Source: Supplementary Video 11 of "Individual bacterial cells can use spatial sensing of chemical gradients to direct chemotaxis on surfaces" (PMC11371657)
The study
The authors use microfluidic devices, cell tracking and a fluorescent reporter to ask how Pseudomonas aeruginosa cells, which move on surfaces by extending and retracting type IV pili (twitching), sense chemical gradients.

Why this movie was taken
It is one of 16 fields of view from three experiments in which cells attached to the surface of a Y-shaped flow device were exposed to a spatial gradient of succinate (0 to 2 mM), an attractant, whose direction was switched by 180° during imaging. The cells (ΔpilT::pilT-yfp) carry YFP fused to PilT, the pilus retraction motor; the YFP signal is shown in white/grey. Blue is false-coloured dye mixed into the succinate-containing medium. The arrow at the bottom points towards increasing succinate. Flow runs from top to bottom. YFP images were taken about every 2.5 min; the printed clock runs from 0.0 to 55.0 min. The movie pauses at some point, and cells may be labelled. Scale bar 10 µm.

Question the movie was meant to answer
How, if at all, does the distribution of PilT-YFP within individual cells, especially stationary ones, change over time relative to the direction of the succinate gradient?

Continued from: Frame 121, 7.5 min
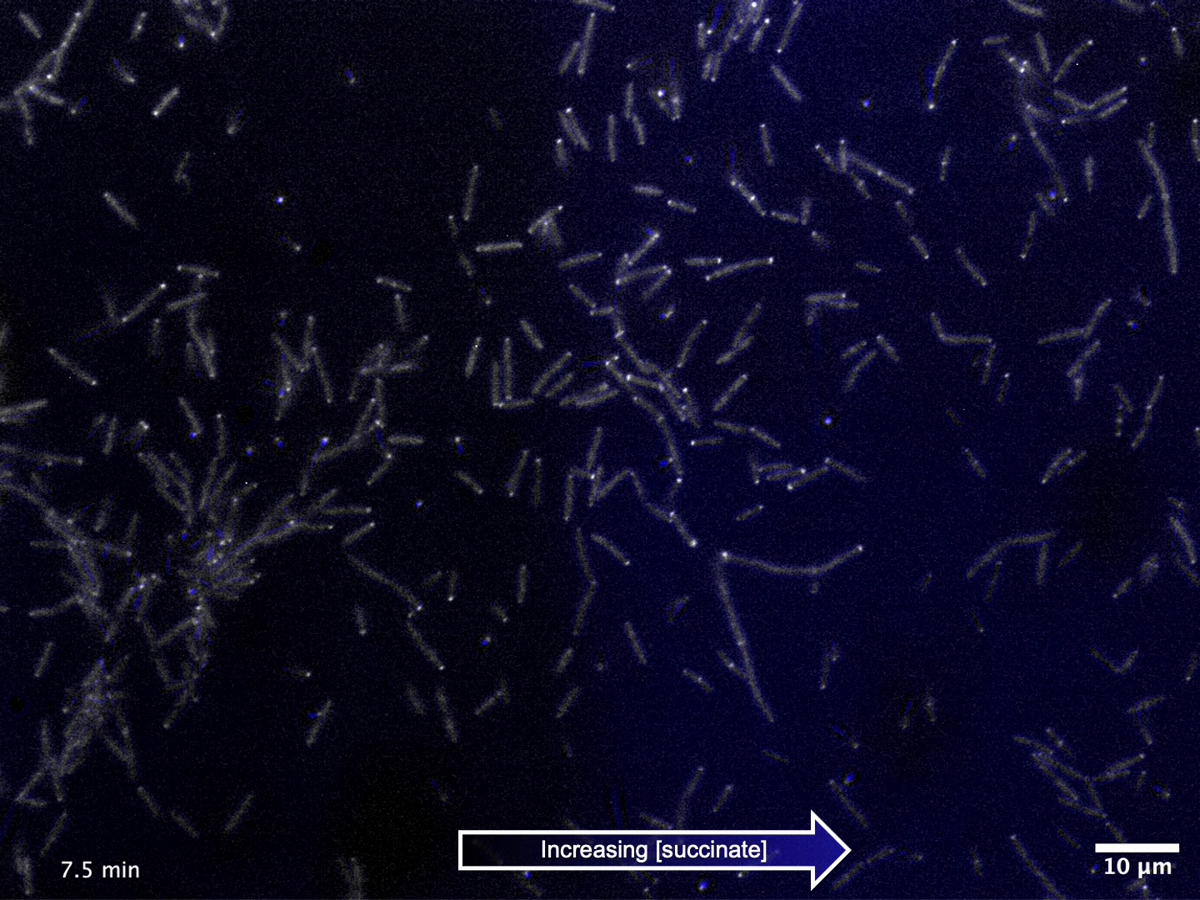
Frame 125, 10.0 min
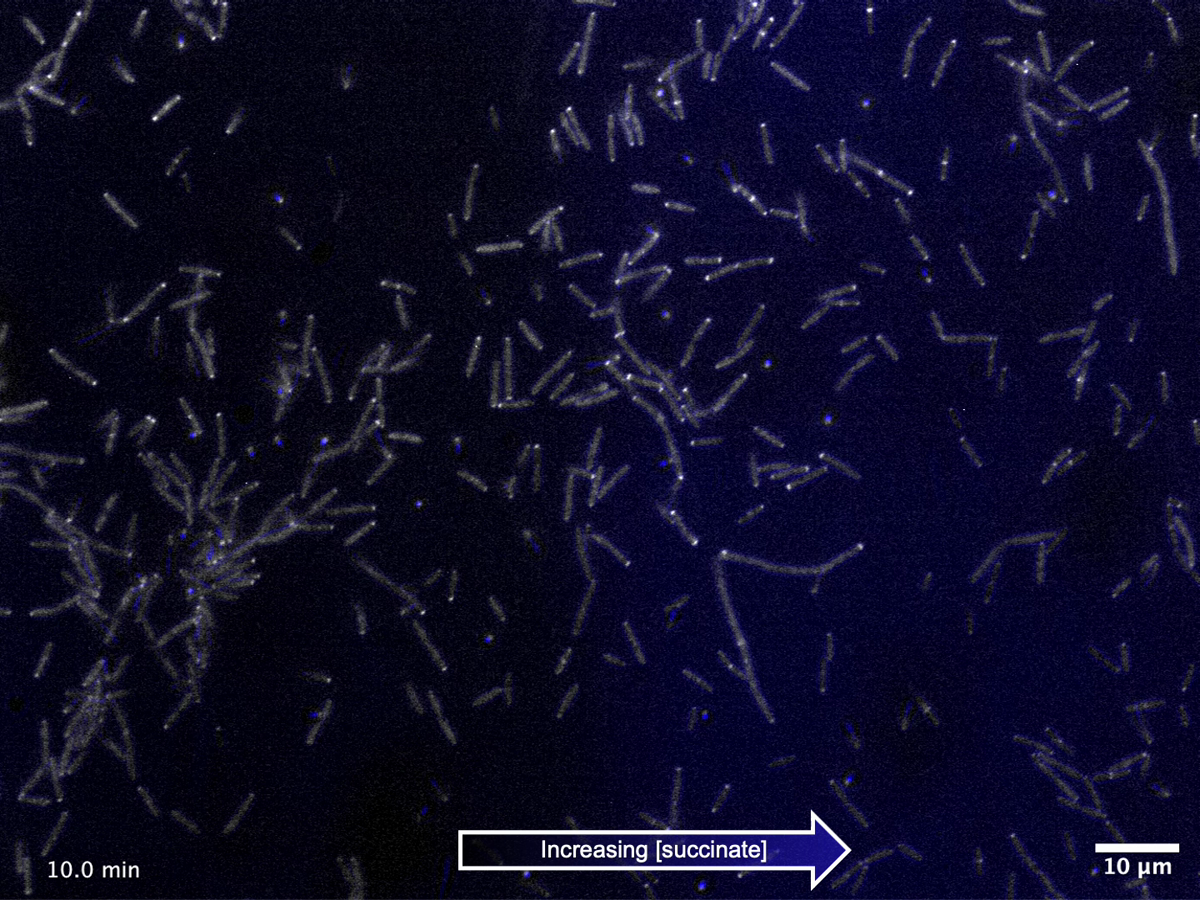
PilT at the leading pole continues to go with travel up the gradient. The rod that has been sliding toward higher succinate advances another 1.6 µm, now also drifting upstream past its neighbour, with its bright focus still in front. Four successive steps of 1.3 to 1.7 µm give a nearly steady pace of about 0.6 µm per min, as expected if pili at that pole keep gripping and retracting.

The stationary two-focus rod brightens again at both poles together. The earlier dimming was therefore transient, probably a focus change, and its motors stay shared between the poles in much the same ratio.

Cell contacts remain loose. The zigzag near the centre loses a linking rod, so at least part of it was separate touching cells. One rod of an end-to-end pair leaves and another appears against the adjacent cluster, probably the same cell pulled about 4 µm toward lower succinate. A tilted rod also settles flat. The gradient has not switched, and I see no collective PilT shift.

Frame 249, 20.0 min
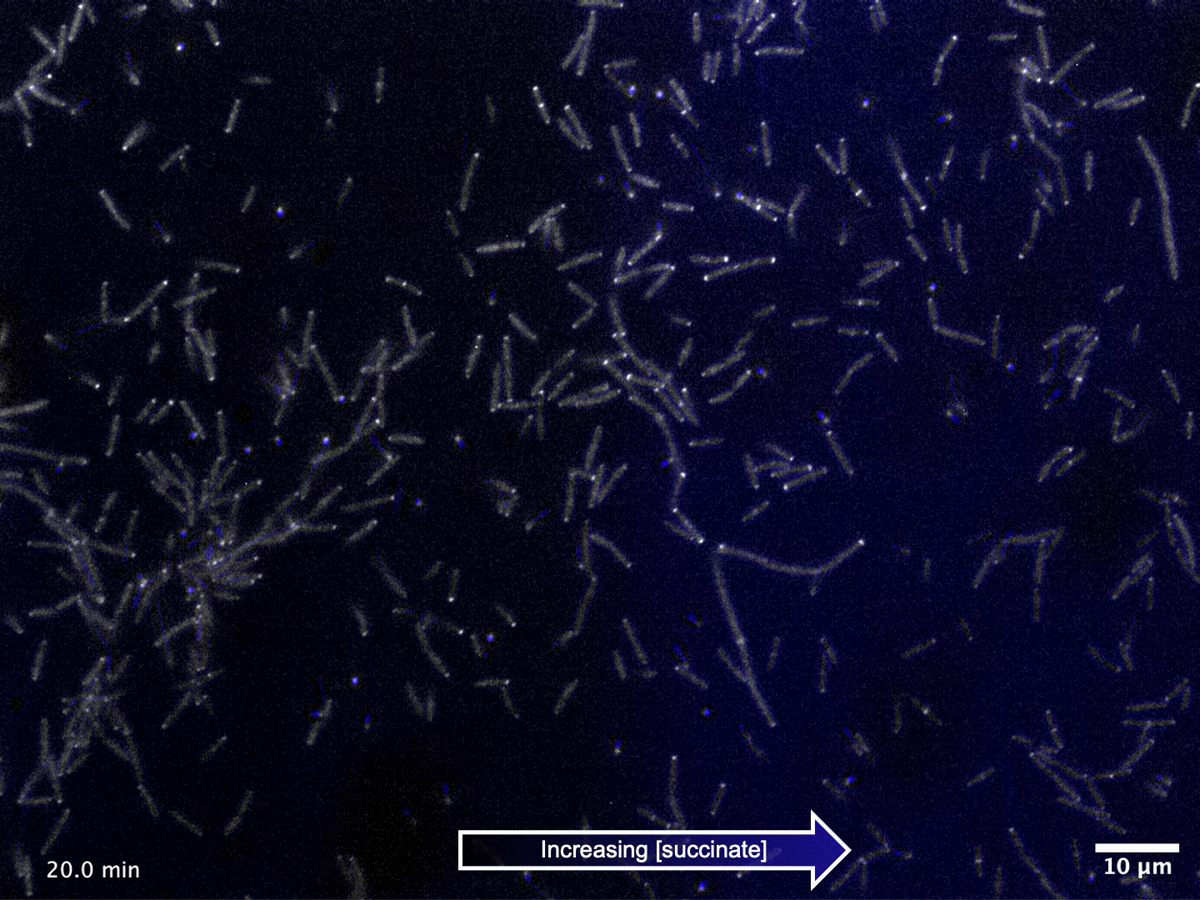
A PilT-led rod keeps climbing the gradient, while cells that hold their place largely keep their pattern. The sliding rod covers almost 6 µm more between 10 and 20 min, toward higher succinate and upstream, passes its neighbour and still carries its bright focus in front. Since the start it has gone about 12 µm without reversing, which is what sustained pulling from one pole should give; a single cell cannot say whether succinate or chance set that direction.

The stationary two-focus rod is now probably dividing: it has thinned midway and bends there, with strong PilT left at its higher-succinate outer pole and little at the other. A longer rod at the edge of the central cluster keeps bright foci at both poles throughout, so PilT can stay shared between poles for 20 min, although individual motors may still exchange.

Much of the other movement is pivoting. A long rod on the higher-succinate side swings steeply while its bright pole shifts only a few micrometres and its far end blurs, probably lifted off the surface. A line of cells beside the low-succinate cluster has split up. Succinate still rises in the same direction.

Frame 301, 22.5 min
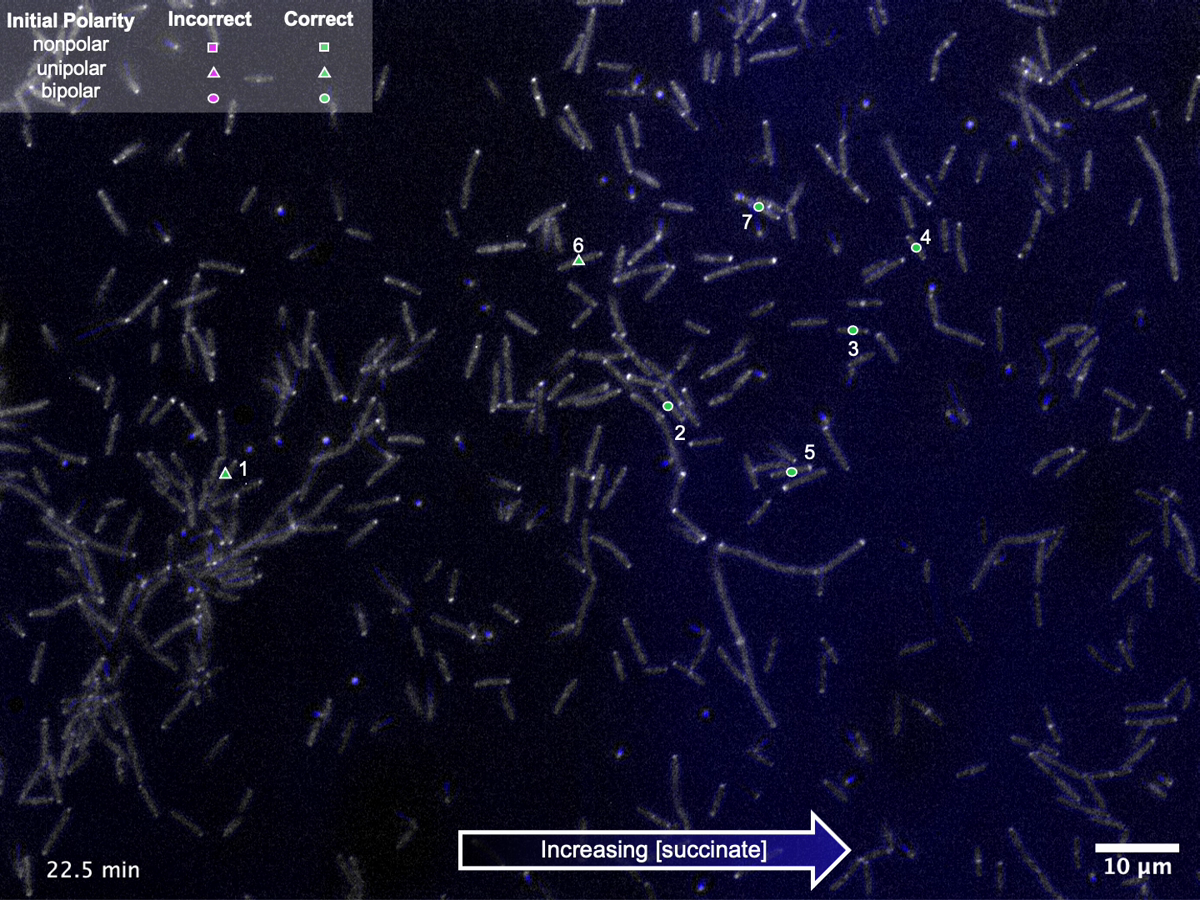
The authors pause here to mark seven scattered cells, five classed as bipolar and two as unipolar, while succinate still rises in the original direction. The key calls this the "initial" polarity, so the marks most likely record where PilT sits just before the gradient is reversed, and "correct" most likely scores a later shift toward the pole that will then face higher succinate. They are not evidence that PilT has already moved toward succinate.

The rods themselves fit that reading. One marked unipolar rod, at the edge of the rich stream, carries its clearer focus at the higher-succinate pole, as it has since the start. A marked bipolar rod farther into the rich side had PilT mainly at its higher-succinate pole at 15 min and now shows both poles, the opposite of gathering up-gradient. Cells with PilT at both poles are poised to change by losing one focus; a unipolar cell must move it from end to end.

The bright-poled rod that has been climbing the gradient creeps a little farther. The long bent chain keeps its end foci, and a few rods tilt or rearrange.

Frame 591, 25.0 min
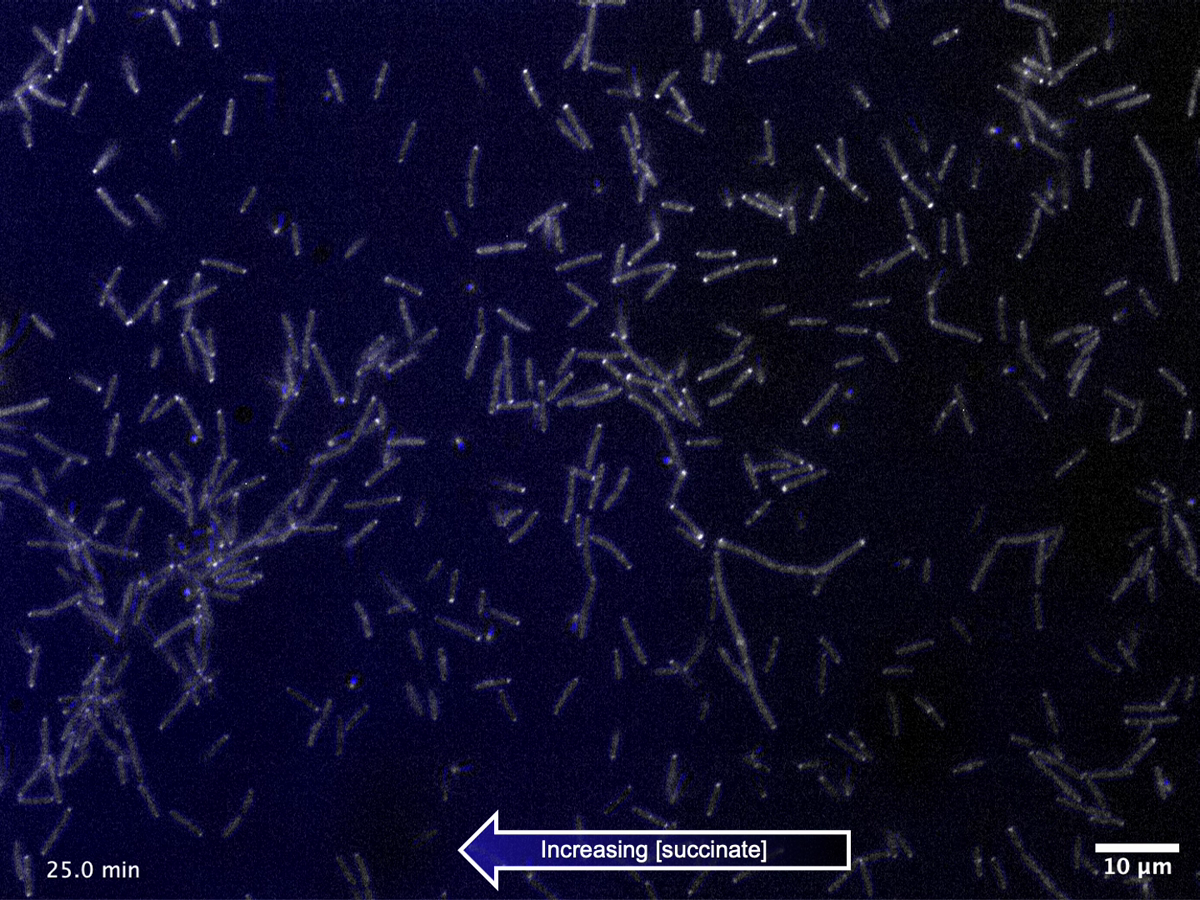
The succinate gradient has now reversed, so without moving, each stationary cell finds its formerly low-succinate pole facing the richer side. The dye confirms this: the dense branching cluster that sat in poor medium is now in rich medium, and cells on the opposite side have lost succinate. The switch also briefly changes concentration over time, upward or downward depending on location, so an immediate response could not be credited to comparison along the cell body. Later changes under the steady reversed gradient will be more telling.

PilT-YFP has barely followed yet. A two-focus rod at the edge of the central cluster keeps both bright poles, and the bent chain keeps its end foci. A short rod above mid-field gains a focus at its newly richer pole, but that end was blurred before and has just come flat, so landing could explain it. The rod that climbed the old gradient moved about 2 µm more and now abuts a marked bipolar rod, its leading focus still bright although that pole now faces poorer medium.

Most cells stay attached through the switch, though a few rods appear or rearrange, probably by landing or twitching.

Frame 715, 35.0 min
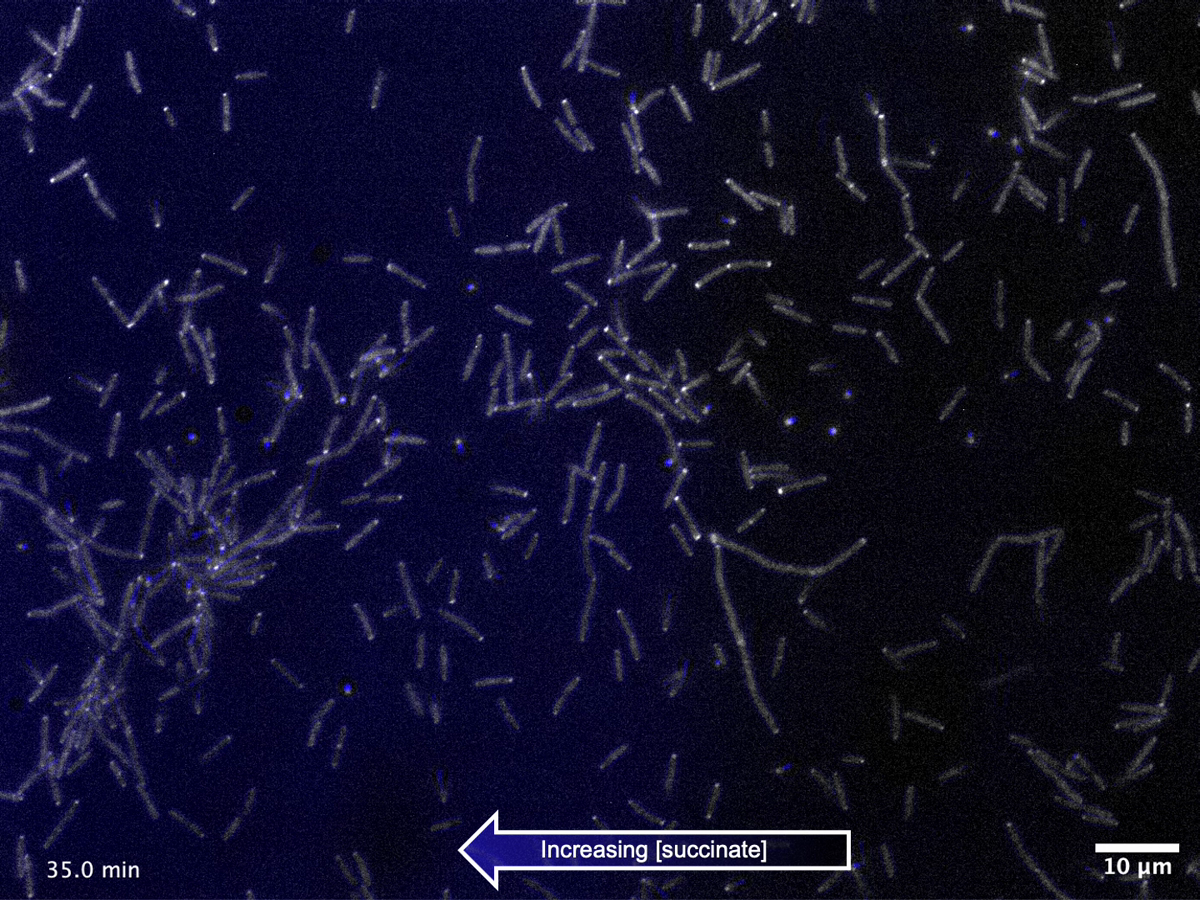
Ten minutes into the reversed gradient, a minority of cells are re-weighting PilT toward the pole that now faces richer succinate. A marked unipolar rod near the boundary between the streams, where the dye changes steeply, loses the focus at its old high-succinate pole and brightens at the opposite one, while creeping only about 0.6 µm. A two-focus rod at the edge of the central cluster dims at its poorer pole step by step, from nearly three times to under twice its body signal, and keeps the richer pole bright. A marked bipolar rod above mid-field likewise keeps only its richer focus and begins to edge that way. Gradual loss at one pole with the other steady fits motors leaving or disassembling at the rear, rather than the whole cell going out of focus. Since the first two cells hardly move, comparison along the cell body is a good explanation, although the switch itself also gave a passing change in concentration.

The rod that climbed the earlier gradient has stopped against its neighbour. Its old leading focus has faded and a new one appears at its other pole. A marked rod in the stack also loses its poorer focus, but that end blurs and has probably lifted.

The bent chain keeps its end foci. On the poorer side, a rod leading an end-to-end line creeps about 3 µm upstream with PilT bright at its front.

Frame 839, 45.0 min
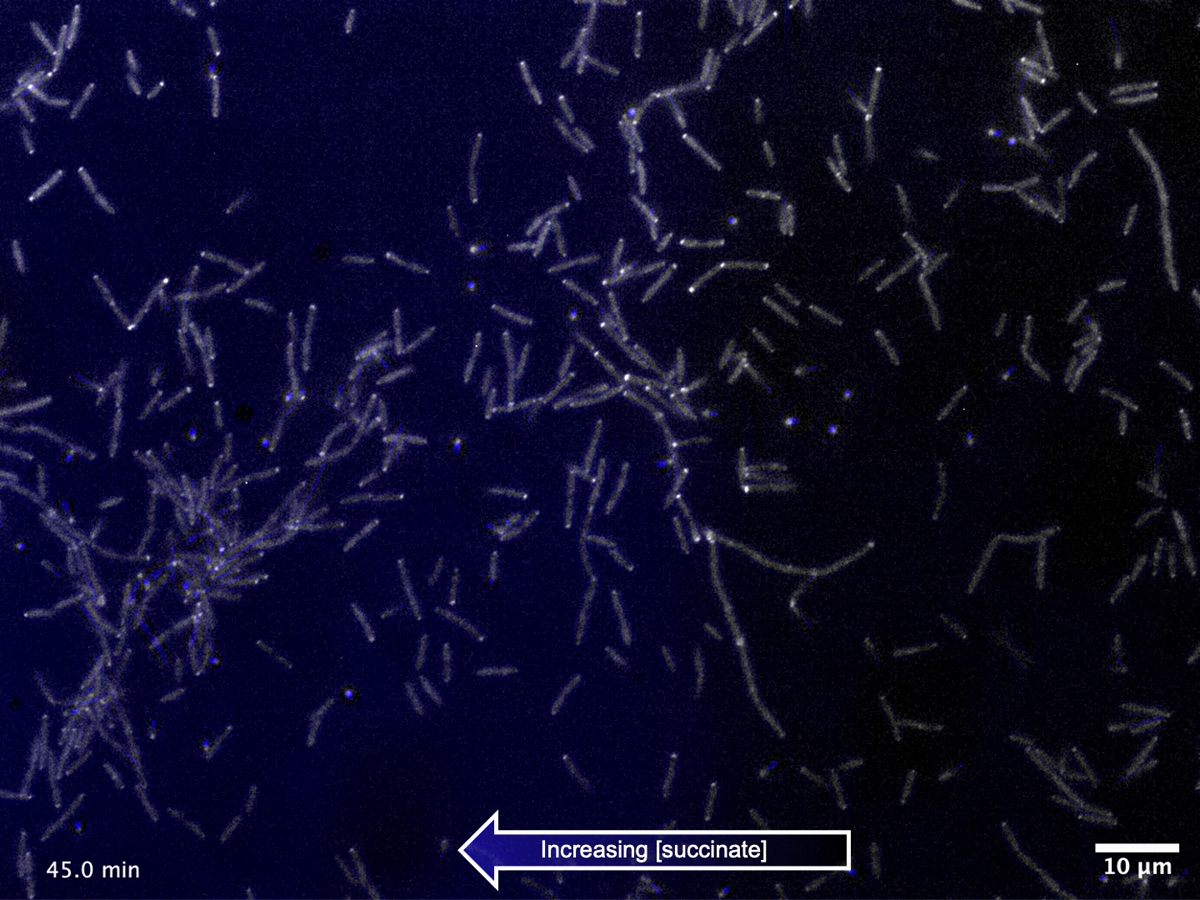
Cells that re-weighted PilT keep the new pattern, and some now pull in its direction. Above mid-field, the marked rod that lost its poorer focus leaves its neighbour and travels about 7 µm in successive steps, obliquely upstream and toward higher succinate, led by its one bright pole. Repolarization first and travel afterwards is the order expected if motor placement sets direction. Below, another rod covers about 4 µm in short uneven steps to a stack of rods, its rear end lifting; its leading pole was bright all along, so it shows motors in use, not motors relocating.

Among cells that hardly move, the marked rod near the stream boundary now has PilT only at its richer end, having crept less than 1 µm since the switch. The two-focus rod at the edge of the central cluster stays dim at its poorer pole, so the fading is lasting, not a flicker. Most others do not follow: a short rod above mid-field keeps both foci, and the bent chain keeps its ends.

On the poorer side, the upstream-creeping line advances about 5 µm at its front and breaks apart, so it was separate cells. Its upstream travel warns that flow, as well as succinate, may guide movement.

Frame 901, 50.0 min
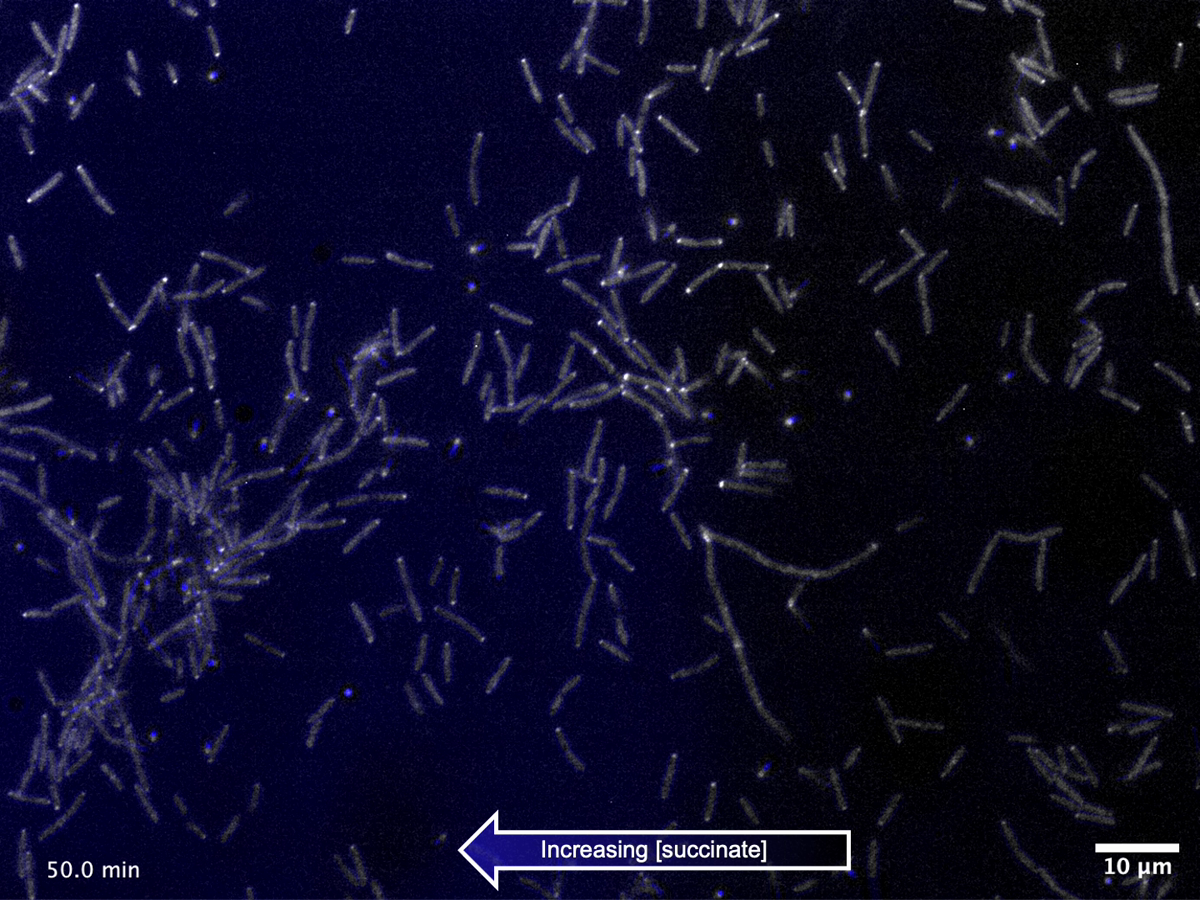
Pulling toward richer succinate continues through PilT-bright leading poles, and the changed PilT patterns hold. The rod beside the stack advances just under 3 µm in two steps and pokes out past its neighbours, so they did not block it. Above mid-field, the marked rod that had lost its poorer focus covers about 3.5 µm more, obliquely upstream and toward succinate, leaving the cell it touched.

A faint rod on the poorer side, without an obvious focus, seems to shift about 5 µm toward succinate but downstream; flow may be dragging a loosely held cell.

Among cells that stay nearly in place, the two-focus rod at the edge of the central cluster still has one bright pole on the richer side and a weak one opposite, about 25 min after reversal was seen. A short rod above mid-field retains both foci, and nearby bright-poled rods are unchanged. Succinate-driven repositioning is therefore real in some cells but slow, taking about 10 min to show, and far from universal.

